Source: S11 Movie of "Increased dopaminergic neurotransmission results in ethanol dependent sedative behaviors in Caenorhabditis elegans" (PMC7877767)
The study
The authors put adult worms on plates with 400 mM ethanol and no food, film their crawling, and test what dopamine signalling and the nerve-to-muscle pathway do in it. They count body bends and measure bend amplitude separately in the anterior and posterior halves of the body.

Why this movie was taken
It is part of the tests of acetylcholine signalling at the neuromuscular junction. A wild-type (N2) adult was kept on 1 mM aldicarb, a drug that increases acetylcholine signalling there, for 60 min, then moved to an ethanol plate and filmed at 120 min of ethanol exposure. Single transmitted-light view in greyscale, one worm on the plate surface; no fluorescent marker. The methods give 10 frames per second for 1 min, but many frames in this file are repeats, so the true interval between distinct frames is unsure. No clock or scale bar is visible in the first and last frames.

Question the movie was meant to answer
How does a wild-type worm move on ethanol after aldicarb treatment, in the front and rear halves of its body?

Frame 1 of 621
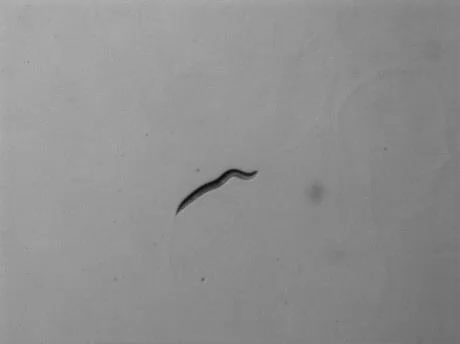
The worm crawls by passing bends backward along its body. Motor neurons of the ventral cord release acetylcholine to contract body-wall muscle on one side, and drive GABA neurons that relax the opposite side; the muscles work against a pressurised body and cuticle, and each bend pushes on the agar. Aldicarb blocks acetylcholinesterase, so acetylcholine lingers at these junctions; prolonged exposure normally leads to sustained contraction and paralysis. Ethanol generally depresses worm locomotion, acting on several targets, including the BK potassium channel SLO-1. The movie asks whether boosting junctional acetylcholine beforehand changes how the two body halves move after 120 min on ethanol.

At this moment the worm holds an uneven posture: one half carries a clear S-shaped pair of bends, while the other lies in a single shallow arc. The body is neither tightly coiled nor completely straight, so muscle on opposite sides can still be contracted differently in at least one half. The bent end is probably the head, because a faint track seems to lead away from the opposite, sharply tapered tip, but movement must confirm this. If so, the posterior is the flatter half. One still cannot show whether these bends are travelling or held, or separate ethanol's effect from aldicarb's.

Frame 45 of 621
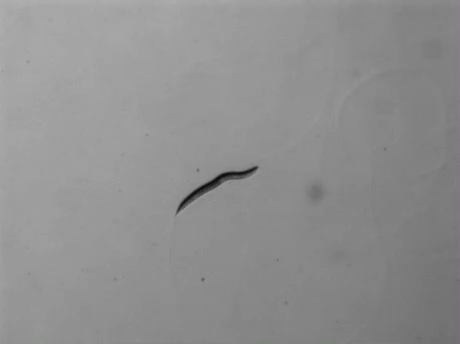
The worm is bending its front end without crawling. The mobile tip first curls to one side, then reaches outward, and the S-bend behind it flattens and shifts slightly toward midbody. Muscle there can still alternate between contraction and relaxation, so residual aldicarb has not locked it in full contraction. This movement makes the bent end more likely to be the head, whose muscles are driven largely by nerve-ring motor neurons. The track is weaker evidence than I suggested, since faint tracks now seem to lead from both ends.

The presumed posterior keeps its shallow arc and the tail tip stays in place. The neck bend loses nearly half its angle while its peak moves only from about 28% to 35% of body length, and the weak opposite bend ahead of it all but disappears at midbody. Bending therefore travels tailward but shrinks on the way. Weak ventral-cord drive, poor coupling of bending between neighbouring body regions, or muscle contracting on both sides could all explain this. The movie cannot separate them, nor ethanol from aldicarb, and a brief pause is also possible.

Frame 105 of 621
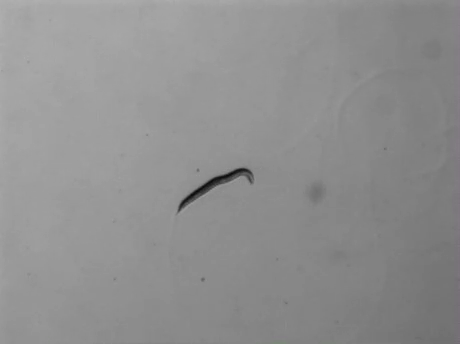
The worm reverses its head bend and then deepens it, so the anterior neuromuscular system can still contract one side while the opposite side yields. The head first swings across from its outward reach, pauses in a shallow curve, then curls into a tight hook. This stepwise deepening supports active bending, presumably driven by nerve-ring and anterior motor neurons, and again argues against fixed contraction by residual aldicarb in this region.

The older bend keeps travelling tailward, from about a third of body length to midbody, but loses roughly half its angle on the way. The posterior arc becomes a little straighter and its bending concentrates closer to the tail, while the tail tip creeps only slightly headward, so strong head bending still produces almost no propulsion. This makes the front-rear difference clearer and a whole-body pause less likely. Posterior muscle may be receiving weak or poorly coordinated drive, or its two sides may be stiffened together; straightness alone cannot distinguish these, or assign the defect to ethanol or aldicarb.

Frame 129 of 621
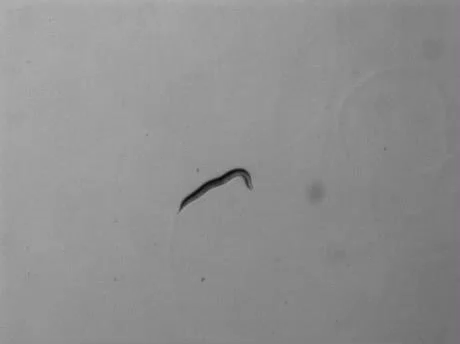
The worm passes its head bend a short way backward, the first step of a forward crawling wave. The hook tightens first, then its tip swings slightly outward while the bend broadens and its peak moves behind the head, leaving a longer, straighter stretch of head in front. Contraction has therefore probably spread from head and neck muscle to the next muscles back, through B-type ventral-cord cholinergic motor neurons, which in other work sense bending and induce the same bend just behind it (PMC5780042).

The shallow bend that had reached midbody slips about another tenth of body length tailward, into the rear half, with little further loss, so front-to-rear coupling is reduced rather than absent. Bends that slide backward over the agar give little thrust, and the tail tip moves headward by only a small fraction of body length. Most of the posterior trunk stays nearly straight, while the posterior arc narrows to a short, sharper curve near the tail. This wave has not yet produced a large bend in the rear; whether it will do so remains open.

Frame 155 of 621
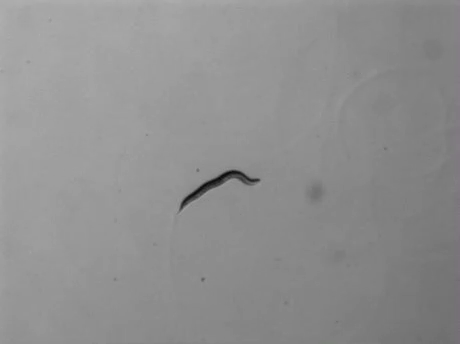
The worm switches its head to the opposite bend, so the anterior motor circuit can still begin the next half-cycle. The hook opens steadily, then the head tip curves the other way while the older bend persists behind it, giving the front end an S-shape. Head and neck muscles are therefore being contracted on opposite sides at the same time. In other work this switching involves cholinergic head motor neurons such as SMD (PMC4854516), with feedback from head bending (PMC6010301); which neurons act here is not visible.

The older bend moves from about 21% to 29% of body length and loses some two-fifths of its angle. The weak bend beyond midbody slips only slightly farther and keeps most of its small angle, so a faint remnant of the earlier wave survives in the rear half. The wave thus loses most of its amplitude before producing a clear posterior bend, consistent with weak relay through the ventral cord or with muscle stiffened on both sides. The tail tip holds still, neither advancing nor slipping back, so the small headward creep seen earlier has not become sustained crawling.

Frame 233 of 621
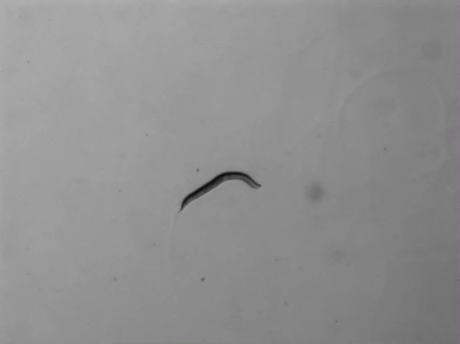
The worm gives up the head bend it had just begun and curls back to the side of the older neck bend, so that half-cycle never becomes a travelling wave. This qualifies my last note: the head could start the next bend, but did not pass it on. The opposite bend flattens close to the head, which straightens and then hooks the other way. The hook opens and spreads backward into the older bend, making one broad anterior arc, while the tip begins to turn again. Head muscles therefore still alternate, and neighbouring body regions still share bending over a short distance. The head oscillation probably fails to recruit ventral-cord motor neurons in strict alternation.

The older bend keeps slipping tailward as it weakens, and the rear edge of the fused arc ends at midbody, nearly a tenth of body length farther back than before. The faint bend that had crossed midbody disappears, leaving the posterior trunk almost straight up to the held curve near the tail, whose tip does not advance. Waves thus reach the rear half only as a trace, which strengthens the case for a persistent front-rear difference, but weak posterior drive and two-sided muscle stiffness remain equally possible.

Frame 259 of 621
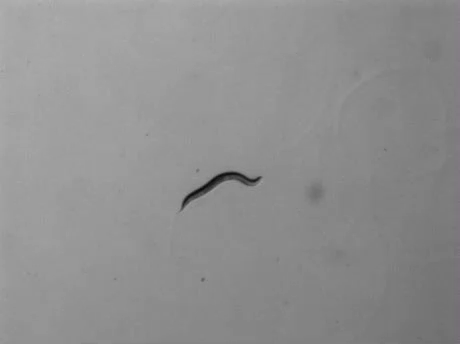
The worm starts another head half-cycle and carries this one further. The head tip, just beginning to turn at the last note, curls steadily to the side opposite the broad neck arc until the front end forms a clear S. Head muscle on one side is now contracting while neck muscle on the other side holds the arc behind it, so the front still supports opposite contractions close together. The steady deepening fits a sustained motor command, probably from nerve-ring motor neurons, rather than a passive recoil.

The neck arc gives up its front end to the new bend and shifts tailward as a whole, by about 7% of body length, losing roughly a sixth of its angle. The trunk behind it, nearly straight before, gains a faint opposite curve past midbody, so the rear is not completely rigid. That favours weakened but surviving coupling over complete two-sided locking, although partial stiffness could give the same shallow curve. The tail tip barely moves, so the worm still gains little ground; whether the new head bend travels backward remains to be seen.

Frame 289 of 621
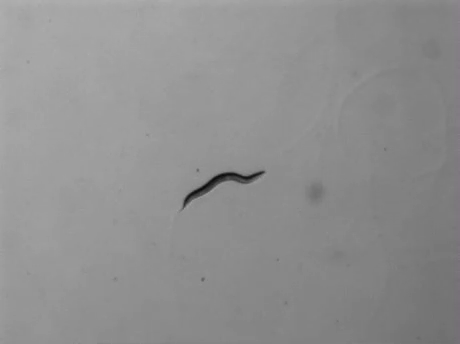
The worm completes the half-cycle left open at the last note and passes part of the new head bend backward. Head muscle first contracts further, hooking the tip more sharply, then yields. The tip swings outward until the head is almost straight, while the bend persists just behind it, its peak a little nearer the neck and clearly shallower. Muscle on that side is therefore probably relaxing at the tip while contraction survives in the next segments, as in a forward wave. Simple relaxation of the hook could also account for part of this broadening.

The older neck arc moves tailward by about as much as the new bend, some 6-7% of body length each, so the two begin to travel as a train rather than one closing on the other. The arc loses about a fifth of its angle on the way. The trunk behind keeps only its faint curve, and the tail tip gains almost no ground. The head can thus complete a bend and release it, but relay into the rear remains weak; neither poor posterior drive nor two-sided stiffness is excluded.

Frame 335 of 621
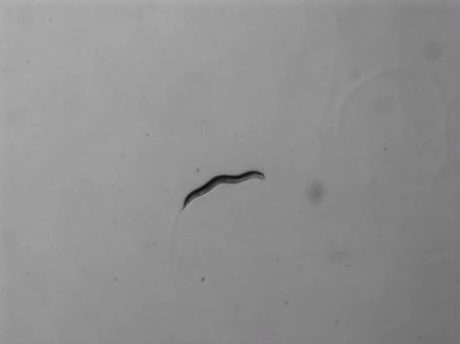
The worm now relays a bend further than at the last note and starts the next one on the other side. Head muscle first briefly re-tightens the old curl, then the tip straightens, crosses over and hooks steadily the opposite way. The bend behind it moves tailward and flattens as the new one grows. This favours true backward propagation over the simple relaxation I left open, probably through anterior cholinergic motor neurons that respond to bending ahead of them.

The older arc keeps pace, slipping from about 43% of body length to midbody, where it becomes narrower and loses nearly a third of its angle, so the two successive bends go on travelling together. Front-rear coupling therefore survives, but total bending falls with distance. The posterior trunk keeps its faint curve, and the tail tip creeps headward only slightly while the head gains no ground, so the bends mostly slip over the agar. Weak ventral-cord drive and stiff, co-contracted posterior muscle would both damp the wave this way.

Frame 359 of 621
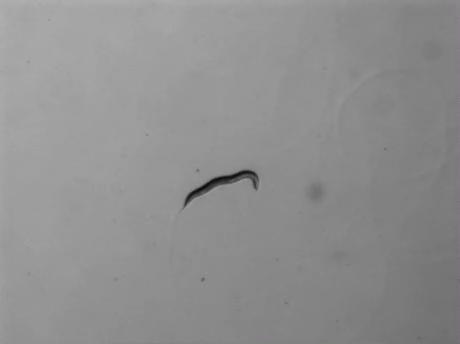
The worm deepens the head bend it had just begun. The head tip folds steadily from a shallow curve into a tight hook, with no reversal, so muscle on one side of the head and neck keeps contracting while the opposite side lengthens. The hook's peak also shifts slightly tailward, so contraction has probably recruited neck muscle as well as deepening at the tip.

The two bends behind it keep moving tailward together, by about 4-7% of body length, but lose amplitude quickly: the opposite bend at the neck falls to less than half its angle, and the arc just past midbody loses over two-fifths. Damping therefore acts while the bends travel, although some relaxation in place is also possible. No comparably large bend appears farther back; the curve near the tail is held unchanged, as if set separately from the passing waves, and the tail tip scarcely moves. Strong head contraction is still not matched by bending behind, through either weak ventral-cord relay or stiff, co-contracted muscle.

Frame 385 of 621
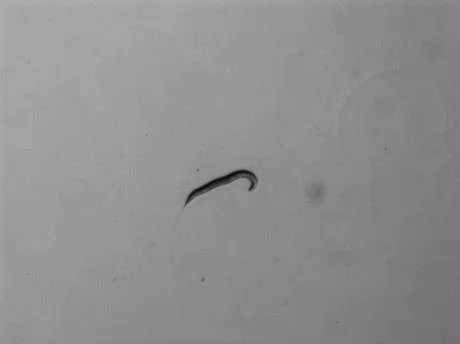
The worm keeps driving the same head bend and spreads it farther back, so this is a prolonged contraction rather than a switch to the next half-cycle. The head tip curls steadily inward until it points partly tailward, turning the angular hook into a rounder, deeper arc whose rear edge extends farther into the neck while its peak stays in the head. Head and neck muscle on one side are therefore shortening together, probably under sustained nerve-ring and anterior ventral-cord drive, while muscle on the opposite side still lengthens.

The shallow opposite bend behind the neck disappears, and the arc just past midbody collapses to a trace, leaving the trunk almost straight up to the held curve near the tail. The earlier wave has thus decayed just behind midbody without a comparably large posterior bend. The tail tip creeps headward by about 3% of body length, mostly in one quick step at the end, but the front of the hook does not advance, so much of this may be the body drawing in rather than crawling. Poor relay and two-sided posterior stiffness both remain possible.

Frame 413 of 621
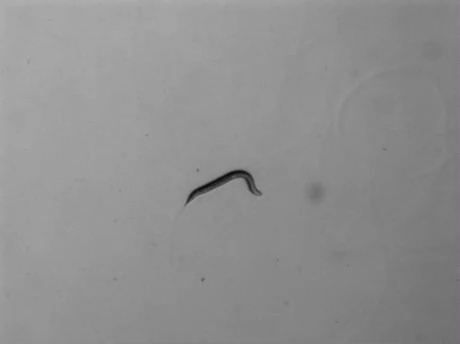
The worm ends its prolonged head contraction and starts the opposite half-cycle. The tip unrolls steadily from the hook until the head is straight, then turns outward to the other side, last and most sharply at the very tip. Because the tip passes beyond straight, opposing head muscle is probably contracting, not just recoiling as the first side relaxes. The bend it leaves behind stays strong at the neck, keeping about two-thirds of its angle as its centre slips back by some 12% of body length, so contraction has outlasted release at the tip and moved backward, as in a forward wave. This shows the long hook was a slow phase of the cycle, not a locked contraction.

The trunk loses its last trace of the earlier midbody arc and now runs almost straight to the slight curve near the tail, whose tip barely moves. The neck bend thus stops abruptly at a trunk that has not yet taken it up. Weak relay and two-sided stiffness both still fit.

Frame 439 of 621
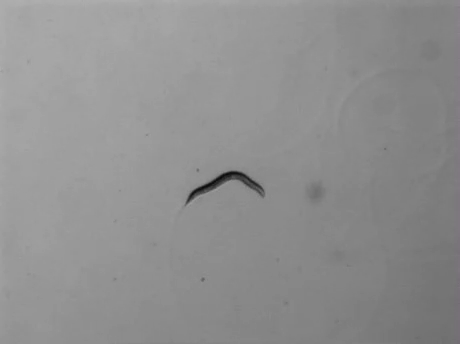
The worm finishes a brief, shallow head half-cycle and begins the next one. The outward turn first extends from the very tip into the rest of the head, then flattens as the tip crosses over and starts curling back to the side of the neck bend. Opposing head muscles therefore still take turns, though this half-cycle is much weaker than the long hook before it, probably because the nerve-ring command was shorter or weaker.

The neck bend opens steadily into a broad arc, and its centre slips nearly another tenth of body length tailward. The straight trunk behind it gains a faint opposite curve about two-thirds of the way back, so the front of the posterior half now takes up some bending, which softens the abrupt stop I described. Because the arc broadens as it moves, part of the change may be muscle relaxing in place. The tail tip stays put: the head's outward reach comes from unbending, not crawling. Weak relay and two-sided posterior stiffness remain unresolved.

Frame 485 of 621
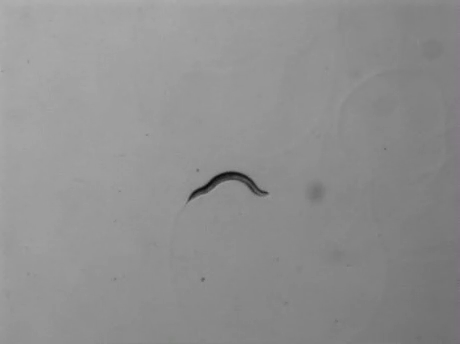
The worm adds a second head bend on the same side as the old neck bend, then switches to the opposite half-cycle. The head tip hooks steadily inward, then the hook opens and spreads backward until it fuses with the neck bend into one broad anterior arc. The tip then crosses over and turns outward more quickly. As in the earlier fused bend, the previous outward swing was probably too weak or brief to recruit ventral-cord motor neurons in alternation, so it never separated the two bends.

The arc's rear edge now extends past midbody to about two-thirds of body length. The faint opposite curve in the posterior trunk deepens and itself moves tailward, to about three-quarters of the way back, so muscle there can still shorten on one side against the other. This argues against complete two-sided locking in that region, though partial stiffness or passive bending by the front remains possible. The tail tip creeps headward by a few percent of body length and the body's centre by about 2%, partly because the head unbends, so propulsion remains minimal.

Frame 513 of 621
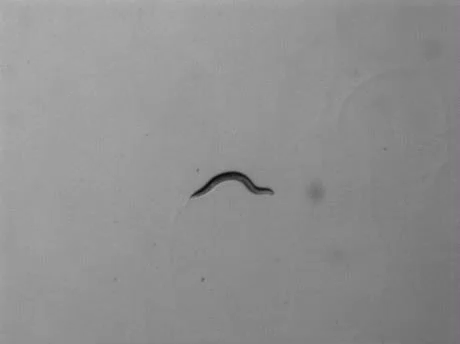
The worm now makes a small but real forward advance, the clearest propulsion so far. Head muscle deepens the outward turn into a distinct bend opposite the main arc, then the very tip starts curling back, beginning another half-cycle. The head tip, the body's centre and the tail tip all move forward by similar distances, about 5-6% of body length, so this is not the body drawing in.

The main arc's peak stays almost fixed on the agar as the body shifts forward, so the bend moves tailward relative to the body with little slip. The rear changes too. The curve near the tail, held through many earlier head cycles, opens completely, and the weak opposite curve in the trunk moves back into its place, while the arc extends to about three-quarters of body length. Ventral-cord relay has therefore probably recruited posterior muscle as far as the tail region, though a stiff rear being pulled along the track of the body ahead could look similar. Its new curve is still shallow, so posterior bending remains weaker than anterior bending, but forward coupling has for once run the length of the body.

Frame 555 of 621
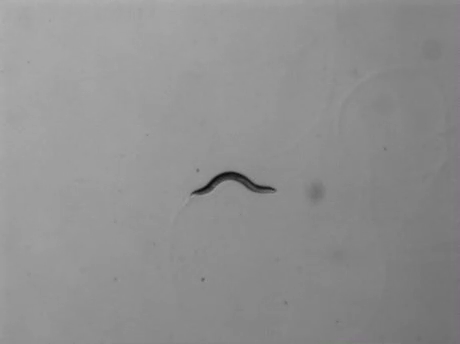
The worm abandons the head half-cycle it had just begun, and the last note's advance runs on for only another 1-2% of body length before stopping. The head tip first uncurls quickly and turns to the opposite side again, where it merges with the bend left behind it into one shallow outward curve, holds there, then flattens at the tip. Two bends on the outward side have thus fused because the half-cycle between them failed. The nerve ring still sends small alternating commands, but this one was probably too brief or weak to start a new travelling wave.

The main arc stays nearly in place, yet the tail region, only faintly curved before, more than doubles its curve opposite to it as the tail tip shifts sideways rather than headward. Posterior muscle can therefore probably shorten on one side, perhaps because ventral-cord drive from the advancing arc arrives late. Passive settling of a pressurised body is also possible. Either way, complete rigidity of the rear looks less likely, although this bend is still small and partial stiffness would also limit it.

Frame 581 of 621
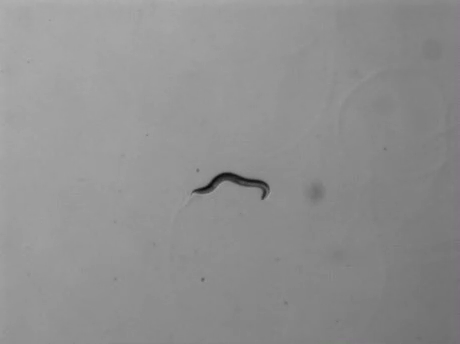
The worm starts a stronger head half-cycle, and the rear half also bends more than before, though the head's gain is larger. The head tip curls steadily to the same side as the main arc, until it forms a tight hook with no reversal, so head muscle on that side is probably under a sustained nerve-ring command. The shallow opposite bend survives between hook and arc but weakens into a nearly straight stretch, so this weak half-cycle separates the two larger bends without growing itself.

The main arc becomes narrower and its peak slips slightly tailward over the agar, while the opposite curve near the tail deepens and the very tip of the tail turns back the other way. The rear half thus carries part of an S of its own. Continued growth of that curve fits active relay into posterior muscle better than the passive settling I left open, though the sharpening arc could also bend the rear mechanically. The tail tip stays almost in place, so this coupling gives no clear thrust. The posterior is therefore damped rather than locked, and weak drive or partial stiffness could still cause the damping.

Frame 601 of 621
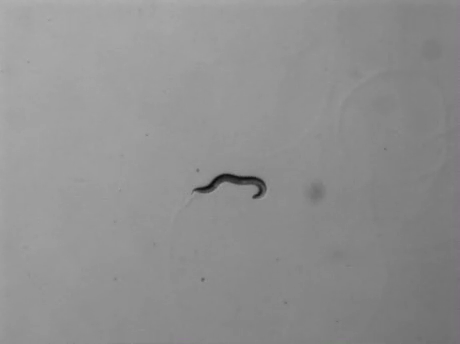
The worm prolongs the same head half-cycle instead of switching sides. Its head tip curls inward, slowly at first and then faster, until it points partly tailward and the angular hook becomes a rounder arc that includes the neck. Head and neck muscle on one side is therefore probably still shortening under a sustained nerve-ring command while the opposite side lengthens, much as in the earlier long hook.

The weak opposite bend behind the hook survives, so the head bend has not fused with the main arc. The main arc flattens a little and barely moves along the body, while the curve near the tail is held without deepening further. The rear's gain in bending at the last note has thus not continued. The tail tip stays put and the front of the hook draws back slightly, as expected if curling shortens the worm's reach without thrust. Weak ventral-cord relay or partial posterior stiffness could each leave strong head bending unmatched behind.

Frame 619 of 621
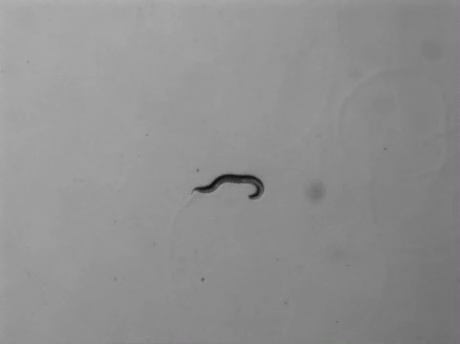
The worm keeps the same head half-cycle going to the end of the movie, and the weak opposite bend between hook and main arc now disappears. The hook deepens a little and its front draws back slightly, while the stretch behind it goes from slightly bent the other way to almost straight. The two same-side bends therefore begin to merge, as in the earlier fusions. The intervening half-cycle was probably too weak to keep ventral-cord motor neurons recruited on the opposite side.

The curve near the tail is held and the tail tip does not advance, so the hook's retreat is shortening by curling, not a reversal.

Overall, this worm bends its head strongly and alternately, but the bends mostly fade around or just behind midbody, with one brief advance. The posterior is damped, not paralysed. In the study's own movie of a wild-type worm at 120 min on ethanol without aldicarb, full waves run to the tail and the worm crawls several body lengths, so ethanol alone is an unlikely cause. Weak drive and partial stiffness remain possible, and without aldicarb-only worms the movie cannot say whether aldicarb needs ethanol to damp the rear.

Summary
The worm crawls when head muscles alternate sides and ventral-cord motor neurons relay each bend tailward, pushing on the agar. Times are frame numbers, because repeated frames make true intervals uncertain. Here the head kept bending and each bend travelled backward, but it shrank on the way and usually vanished around or just behind midbody. From frame 1 to 129 the head swung and hooked while the posterior arc narrowed to a short curve near the tail, which then stayed almost unchanged until about 485. By 233 an unfinished half-cycle had merged into one broad anterior arc ahead of a nearly straight trunk. Two bends then travelled together (259–359), fading with distance, before a long head hook (359–385) that released by 413. Around 485–513 the main arc slipped tailward along the body while staying nearly fixed on the agar, the held tail curve opened, and the worm advanced by about 5% of body length. Afterward the head hooked again, and by 619 the rear carried a modest opposite curve. Over the whole movie the tail tip moved about 27% of a body length and the body's centre about 18%, so propulsion was slow rather than absent.

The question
After aldicarb, this wild-type worm on ethanol bends its front half strongly but irregularly, including long hooks and half-cycles that never become waves (233, 359, 385, 555, 619). Its rear half bends less and often stays nearly straight (233, 413), but it is not paralysed: bending reaches the tail region around the advance and grows there later (513–619). Curvature varied about half as much in the rear half as in the front.

The study's other movies give context. A wild-type worm at 120 min on ethanol without aldicarb crawled about three body lengths in a clip of similar frame count, with waves reaching the tail and more than twice this worm's variation in rear curvature. A dop-2 mutant on ethanol moved only about a fifth of a body length, and a dopamine-treated wild-type worm on ethanol about half; both had weak rear bending, much like this worm. So aldicarb treatment, not ethanol alone, probably damps the rear here, and the result resembles the ethanol-dependent defect of dop-2 worms. This rests on one worm per condition with uncertain frame timing. Without an aldicarb-only worm, it cannot show that the damping needs ethanol, nor separate weak posterior drive from two-sided stiffness. Measured bend counts and amplitudes in many worms are needed.

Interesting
1. The worm drops half-cycles, so two bends on the same side merge (155–233, 439–485, 513–555 on the other side, beginning again at 619). Weak head commands may fail to recruit ventral-cord motor neurons. I am fairly sure of the merging, but unsure of the cause. Calcium imaging of head and B-type motor neurons in crawling worms would test this.

2. The strongest head hooks (105–129, 359–385, 581–619) all curl to the same side, reaching over 100°, whereas the sharpest opposite hook (between 259 and 289) reaches under 80°. The curve held near the tail until about 485 lay on that same side. This could mean a dorsal–ventral imbalance in motor drive or muscle response. Confidence is low from one worm. Vulva position would identify the sides; curvature could then be compared across many worms with and without each drug.

3. The near-tail curve is held for most of the movie while front bends come and go, then opens and reverses as the clearest advance carries an arc past midbody. Total bending in the rear half afterward rises to two to three times its starting value. The rear may respond only when a large enough bend arrives, as body-bend feedback through B-type motor neurons would predict (PMC5780042), or aldicarb's effect may be wearing off. The change is clear, its cause unknown. Longer movies with aldicarb-only controls, and bending a middle segment in a microfluidic channel while imaging posterior muscle calcium, could distinguish these.

